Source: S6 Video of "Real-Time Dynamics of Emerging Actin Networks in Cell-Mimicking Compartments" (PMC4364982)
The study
The authors confine purified actin filaments in flat, cell-sized microfluidic chambers (0.5 µm high, 5–30 µm across). Each chamber joins a controlling channel through a narrow connecting channel, so molecules enter and leave only by diffusion. They add and then withdraw bundling agents (Mg2+ ions, PEG polymers or filamin) and film the actin. There are no cells.

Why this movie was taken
It covers the withdrawal step for filamin, a protein that binds actin filaments. Long filaments (3 µM rabbit muscle actin, one part Atto488-labelled to ten unlabelled) had already been bundled with turkey filamin (filamin to actin ratio 0.1). The controlling channel was then switched to the same actin solution without filamin. White signal is fluorescent actin, seen by epifluorescence in one round chamber; brighter lines are taken to hold more filaments. Single panel, played at 1800x real time; the frame interval is not stated and no clock is printed. Scale bar 2 µm.

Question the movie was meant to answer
What happens to the shape, position and brightness of the bundled actin over time once filamin is no longer supplied?

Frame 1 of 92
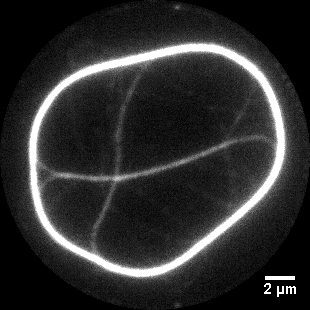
Actin filaments here are semiflexible polymers that lose their direction over roughly 10 µm, so a chamber about 20 µm wide and 0.5 µm high forces long ones to bend and lie nearly flat. Filamin is a flexible dimer with an actin-binding site at each end, and it bundles filaments by bridging them. In other work, filamin binds and releases actin at rates similar to those of α-actinin (PMC2635933), so single bonds are probably short-lived and a bundle lasts because many bridges share the load and detached filamin can rebind. With filamin now absent from the supply, detached molecules can diffuse out through the connecting channel, and the experiment asks whether the bundles loosen, move or come apart as bridges are lost.

At this point the actin is still strongly bundled. Most of it forms a closed, thick ring, standing off the chamber wall over much of its course, with flatter sides joined by rounded corners. Its smooth curves suggest a balance between bending stiffness, filamin adhesion and confinement. Thinner bundles span the interior and cross at a brighter node, where filaments overlap and may be bridged. One splits into a fork where it meets the ring, so its filaments probably join the ring in both directions. The spaces between bundles are dark apart from a few very faint strands and side branches, mostly near that bundle's other end, so some filaments are loose or only thinly bundled. The ring is saturated, so early filament loss from it could go unseen.

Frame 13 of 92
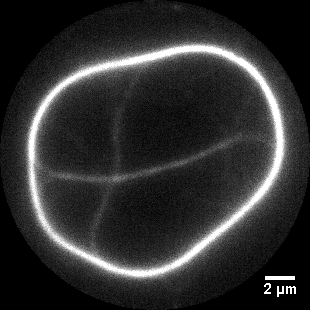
The actin bundles probably keep their organisation and most of their filaments so far; the softening here mainly reflects slipping focus. The ring's saturated core narrows inside a wider haze, and the crossing strands, the fork and the side branch all fade. Yet the total fluorescence in the chamber does not fall, strands of different thickness lose the same fraction of their apparent signal, about 40%, and fixed specks at the chamber wall blur in step. Loss of filamin bridges should instead affect the thinnest bundles first, because fewer filamins share the load and a filament that comes loose has fewer neighbours to rebind. It could not blur specks that do not belong to the network.

What the actin itself does is bend. In the first few frames the shorter strand sways by about 0.3 µm, and the longer strand's end far from the node flattens slightly before arching again, as expected for thin bundles fluctuating thermally between held ends. Both strands still meet at the node, and the ring keeps its rounded, flat-sided shape. No bundle snaps or recoils, so any bridge loss has been too small or too gradual to change the layout.

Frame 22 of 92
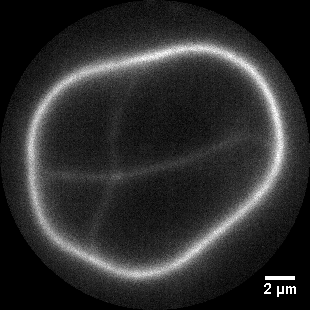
The actin network stays in place and shows no loosening that can be separated from continuing defocus. The ring has fallen below saturation almost all the way round and its profile is broader and softer-edged. Freed filaments fluctuating sideways would do this, but the chamber's total fluorescence falls by only a few percent, and the wall specks, which are not part of the network, are nearly blurred away as well. The same light is mostly being spread over a wider band.

The crossing strands dim and blur too, and their junctions with the ring are nearly lost from view, while the node stays their brightest point, where filaments from both strands overlap. The ring keeps its outline and its gap from the wall. Bent filaments freed of bridges should spring outward, so enough bridges or entanglement probably remain to hold them. Any true thinning at this stage must be small, as expected if filamin escapes slowly through the narrow channel and rebinds on the way.

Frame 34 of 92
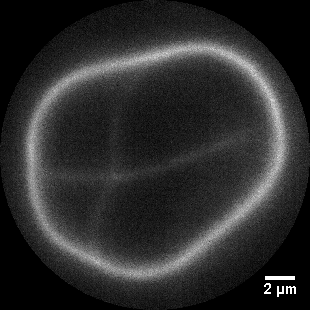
The network still keeps its layout, and its actin content has hardly changed. The ring is dimmer at its crest and wider all the way round, with the same flat sides and corners, but the light summed over the whole chamber is the same as at the start of this interval. With the ring no longer saturated that sum is reliable, so neither bleaching nor loss of filaments from the chamber has been large here. Because the chamber is only 0.5 µm high, filaments can hardly leave focus by themselves, and thick and thin bundles soften alike, so further focal drift is the best explanation for the widening.

The crossing strands are now faint, broad bands. The shorter one is hardest to follow, especially near the ring, and the node barely stands out, so neither bridging there nor the strands' attachments can be judged. Loose filaments are also beyond detection at this blur. The interior stays dark, without the general rise expected if many filaments had left the bundles to spread through the chamber.

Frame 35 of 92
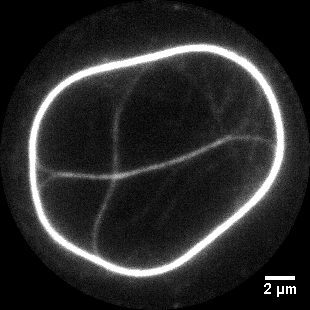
The actin network is still firmly bundled, and the filamin bridges holding it have evidently outlasted the loss of supply so far. Within one frame the ring returns to a narrow, saturated band and the crossing strands become thin and distinct again, all along their former paths. Filaments could hardly rebundle everywhere at once with no filamin being supplied, so this is almost certainly a refocus. The strands are about as bright as in the first frames, so they have lost little actin and bleaching has been slight.

Both strands still join the ring, the fork persists, and the node remains bright. The longer strand bends sharply where faint branches leave it, suggesting that filaments pull or splay in different directions there. Very faint strands in the lower interior may be small bundles or single filaments. Slow filamin escape and rebinding among crowded filaments probably explain this persistence, though saturation again hides modest losses from the ring.

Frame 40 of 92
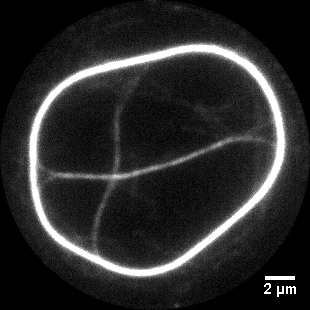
The bundled actin holds its shape while loose filaments around it keep moving. The ring and both crossing strands keep their course, and the node stays put, so enough filamin bridges probably remain to stop the filaments in them from sliding or bending away.

The very faint strands in the interior behave differently: they take a new layout in almost every frame, as expected for single filaments or very thin bundles bending and drifting thermally. These could have escaped from bundles, never been bundled, or entered with the filamin-free actin supply; their number shows no clear rise.

Where the longer strand nears the ring, its faint branches also shift and its sharp bend has eased into a curve, so filaments there are probably only partly bridged and free to splay. The fork at its other end wavers but persists. Loosening, if under way, shows at these ends rather than along the bundles.

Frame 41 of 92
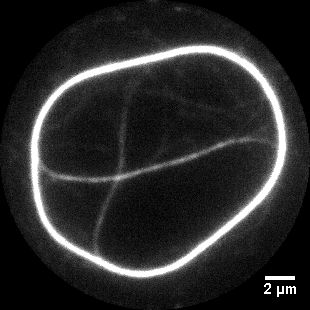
The crossing actin bundles shift at their ends, and the shorter one loses signal, while the ring holds its shape. Where the longer bundle meets the ring beside the node, its fork has become one-sided: the branch curving toward the shorter strand's open end persists, while the opposite branch has nearly vanished and the bundle now sags into a smooth bend. Filaments in the lost branch probably let go of the ring or zipped onto the other branch. Few filamin bridges would hold such a splayed end, so this is a plausible place for early loss, though the fork has wavered before and may re-form.

The shorter strand has swung sideways by 0.2 to 0.4 µm above the node, beyond the shift of the whole field, and its kink has straightened. Its signal there also drops by roughly 30%, against about 10% or less in the longer strand, with focus unchanged. Bleaching would not single out one strand, so some of its filaments may have let go, although a single frame is noisy. The field itself jumps by about 0.1 µm in this step, so the recording may have been interrupted and the change may have been less sudden than it looks. The node moves a little with the strands, still joined, so they remain bundled but flexible.

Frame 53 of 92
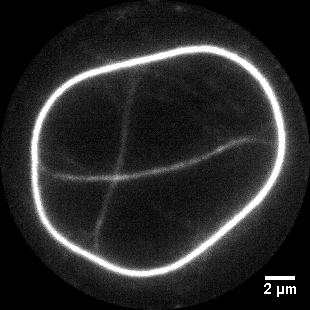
The actin bundles stay joined, and their flexible parts bend back and forth rather than coming apart. The longer strand's end far from the node flattens midway through this interval, by about half a micrometre, and then arches again, while the shorter strand sways about the node. Such reversible motion fits thermal bending of thin bundles whose ends are held, probably by remaining filamin bridges or by filaments woven into the ring. The other end of the longer strand is now faint where it meets the ring, and the lost fork branch has not clearly re-formed; a faint strand splays away nearby, so filaments there are probably only weakly bridged.

The shorter strand does not regain the brightness it lost at the start of this interval's first step, and it keeps fading, so that drop was not a flicker. The longer strand dims more slowly at first, then by a similar fraction, and the ring keeps its outline while its saturated core narrows. Focus changes little, so slow filament loss or bleaching is the likelier cause. The loose interior filaments also become harder to see, so there is no sign that lost signal is reappearing as freed filaments.

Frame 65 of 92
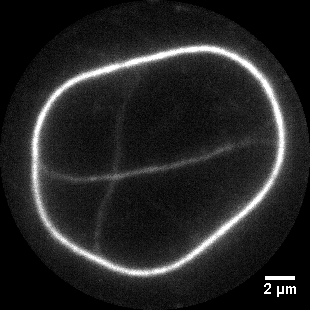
The shorter actin strand swings widely above the node while staying attached below, so the network is flexing rather than dissolving. Its upper half leans further out early in the interval, then swings back by about 0.7 µm, ending about 0.4 µm from where it began, while the lower half moves by only about 0.1 µm and still reaches the ring at nearly the same place. Such motion needs slack and a soft upper part. Thermal bending of a thin bundle could supply it, and losing filamin bridges would probably soften the bundle by letting its filaments slide past one another, but the motion alone does not prove this. The upper end sometimes fans into a broad, faint patch at the ring, so its filaments are probably sparsely bridged there. The node barely moves, so the strands still look coupled.

The longer strand loses most of the arch at its far end, and the faint filament splayed near the node disappears early on. The ring keeps its outline, but its crest falls below saturation over much of its length, and all strands fade. Some defocus contributes, yet the ring does not broaden and the chamber's total signal falls by about a tenth, unlike in the first drift, where it held steady. Bleaching or actin leaving the bundles and the chamber must therefore account for part of the dimming.

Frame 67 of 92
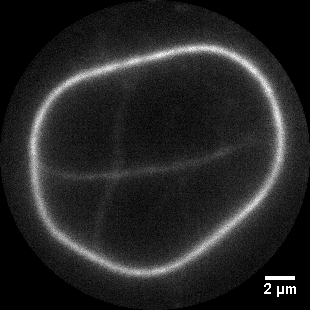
The actin network probably has not changed in organisation over this interval; the sudden softening between the last two frames is best read as a focus jump. The ring and both strands dim and broaden together in a single frame, while the ring keeps its outline, the strands still cross at the node and the chamber's total signal does not fall. Filamin leaving by diffusion and unbinding bridge by bridge should act gradually, and earliest on the thinnest bundles, so it would hardly loosen thick and thin bundles in the same step. It is the reverse of the sharpening at frame 35. Bleaching might contribute to the dimming but would not widen the ring.

The strands keep nearly the same paths, the shorter one to within about 0.1 µm, while the longer one sags slightly less near the node's side of the ring, which fits thermal bending but is hard to separate from blur. With the strands' ends now blurred into the ring, whether any attachment has been lost cannot be judged here. Because the ring is again unsaturated, however, the total can be compared with frame 34, the last heavily blurred frame: it has fallen by nearly a fifth, so actin signal has really been lost since then.

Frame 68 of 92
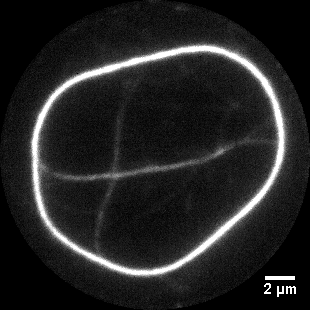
The actin network is still bundled late in the withdrawal, but with less signal than before. In one frame the ring is again a narrow, mostly saturated band, and both strands sharpen along nearly the same paths. Filaments could not plausibly rebundle everywhere at once without a filamin supply, so this second recovery supports the focus-jump reading of the last note. The recovery is incomplete: compared with the sharp frames 35 to 40, the longer strand regains about four fifths of its signal and the shorter one about three fifths. Bleaching should dim both by the same fraction, so the shorter strand has probably lost filaments that the longer one kept.

The attachments can now be judged again. The shorter strand still reaches the ring at its lower end, with its bend there intact. Its upper end fades into a faint, splayed patch, and the longer strand's end beside the node becomes diffuse near the ring; filaments there are probably few and weakly bridged. At its far end the longer strand bends at a brighter spot, and a thin branch reaches the ring while a fainter one diverges. Remaining filamin bridges, perhaps with entanglement, probably hold the bundles together. Saturation still hides modest filament loss from the ring.

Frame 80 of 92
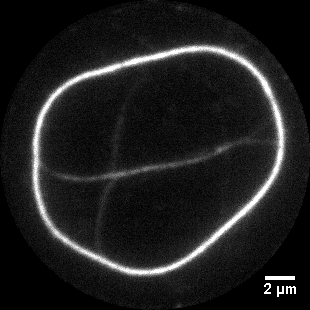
The actin network stays bundled while its weakly held ends keep rearranging. At the longer strand's far end, the filaments alternate between a spread fork and a nearly single tip before the two faint branches reappear. Such reversible splaying fits a few sparsely bridged filaments moving thermally, perhaps briefly zipping together, rather than progressive detachment. The brighter spot where they diverge persists, so filaments probably remain closely packed or overlap there. The shorter strand's upper end leans a few tenths of a micrometre further along the ring, but its lower end and the node hardly move.

The ring keeps its outline while its band becomes narrower and falls below saturation over most of its length. The chamber's total signal drops by about 15%, the shorter strand loses about a fifth, and the middle of the longer strand loses only about a tenth. Focus stays sharp, so this is not drift. Bleaching may contribute, but unequal fading points to some filament loss, and the fixed wall specks hardly fade, although these may not be actin. The loose interior filaments dim too, so no growing pool of freed filaments appears; lost actin would have to leave through the channel.

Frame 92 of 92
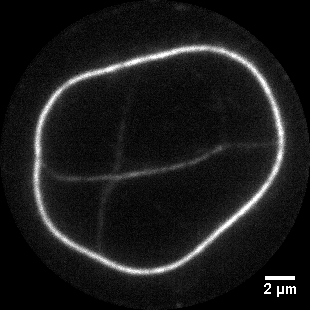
The actin network ends the movie still bundled but thinner in signal, so withdrawing filamin has not dissolved it in the time filmed. The ring remains closed with nearly the same outline, and the longer strand still spans it, crossing the shorter one at the node. At 1800x, one second of playback is half an hour, so the record probably covers hours, probably far longer than a single filamin bond lasts. Slow filamin escape and rebinding between crowded filaments, helped by entanglement, probably explain this persistence.

The weakly held ends keep moving. At the longer strand's far end, the arched tip straightens late, bending sharply at the persistent bright spot, where a faint filament now splays inward. The shorter strand's upper part straightens and fades before visibly reaching the ring, so its attachment there is uncertain.

The ring's crest is now below saturation almost everywhere, and the ring dims without broadening. Compared with the sharp frames after 35, the middle of the longer strand keeps about two thirds of its signal and the shorter strand only about 35 to 40%. Bleaching alone should not separate them, so the shorter strand has probably shed filaments. The ring's own loss cannot be divided between bleaching and filament loss, and no rise in freed filaments supports widespread unbundling.

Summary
Filamin bundles actin by bridging neighbouring filaments, while a shallow chamber forces long filaments to lie bent and nearly flat. Losing filamin should weaken bundles as bridges unbind and detached molecules diffuse out, but many shared bridges, rebinding and entanglement oppose this. At frame 1 the actin forms a thick closed ring and two crossing strands, with a few loose filaments between them. The softening through frame 34 was focal drift: total fluorescence stayed nearly level, fixed wall specks blurred in step, and everything sharpened at frame 35 with the strands as bright as at the start. The blur at frame 67 likewise reversed at frame 68. After frame 35 the strands changed at their ends: one branch of the longer strand's fork was lost at frame 41, when the shorter strand also dimmed and did not recover, the shorter strand's upper half swung by up to 0.7 µm, and the longer strand's far end repeatedly splayed and regrouped. By frame 92 the network is dimmer but still bundled. Without a clock only frame numbers are secure, although 1800x playback implies the record probably spans hours.

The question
Shape and position are clear: the ring stays closed with nearly the same outline, its enclosed area shrinking by only about 2%, and the strands still cross at about the same place. Brightness falls late rather than early. The total can be compared in frames where the ring is essentially unsaturated: about 18% is lost between frames 34 and 67, and a further 29% between frames 67 and 92. The fading is also uneven: from the sharp frames after 35 to the end, the middle of the longer strand keeps about two thirds of its signal, the shorter strand about 35 to 40%. Bleaching at constant illumination should act from the start and dim both alike, so at least the shorter strand probably lost filaments after a delay, as expected if filamin escapes slowly. How much of the ring's dimming is bleaching stays unresolved, since exposure is unknown and no bleaching control is available. Loose filaments became fewer or fainter. In the same study's Mg2+ withdrawal movie the bundles spread out and filled the dark interior; nothing like that happens here. Filamin withdrawal therefore caused slow, partial thinning at most, without wholesale unbundling. Filamin itself was not imaged.

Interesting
By the end the ring sits about 0.15 µm further inward where the longer strand's near end attaches, with a slight dent, and about 0.2 µm further inward beside its far end, after allowing for a similar drift of the whole field. Another side bulges outward by about 0.1 µm. The strand may be pulling its ends together, but it remains curved rather than taut, so a softened ring changing shape is as likely. I am fairly sure of the shift, unsure of its cause. Cutting the strand with a laser would show whether the ring recoils.

The shorter strand's drop at frame 41, roughly a quarter of its signal above the node and less below, comes with the loss of the fork branch and a small jump of the whole field. Filaments may have let go together, perhaps during an interruption in recording. Thinner bundles may lose bridges or filaments first. Confidence is moderate that filaments were lost and low on how. Unsaturated imaging with a bleaching control, plus labelled filamin, would test this.

A bright spot persists from frame 68 where filaments diverge at the longer strand's far end. It could be an overlap or a cluster of retained filamin that limits unzipping. Confidence is low to moderate; two-colour imaging of filamin and actin, with photobleaching recovery, could distinguish these.

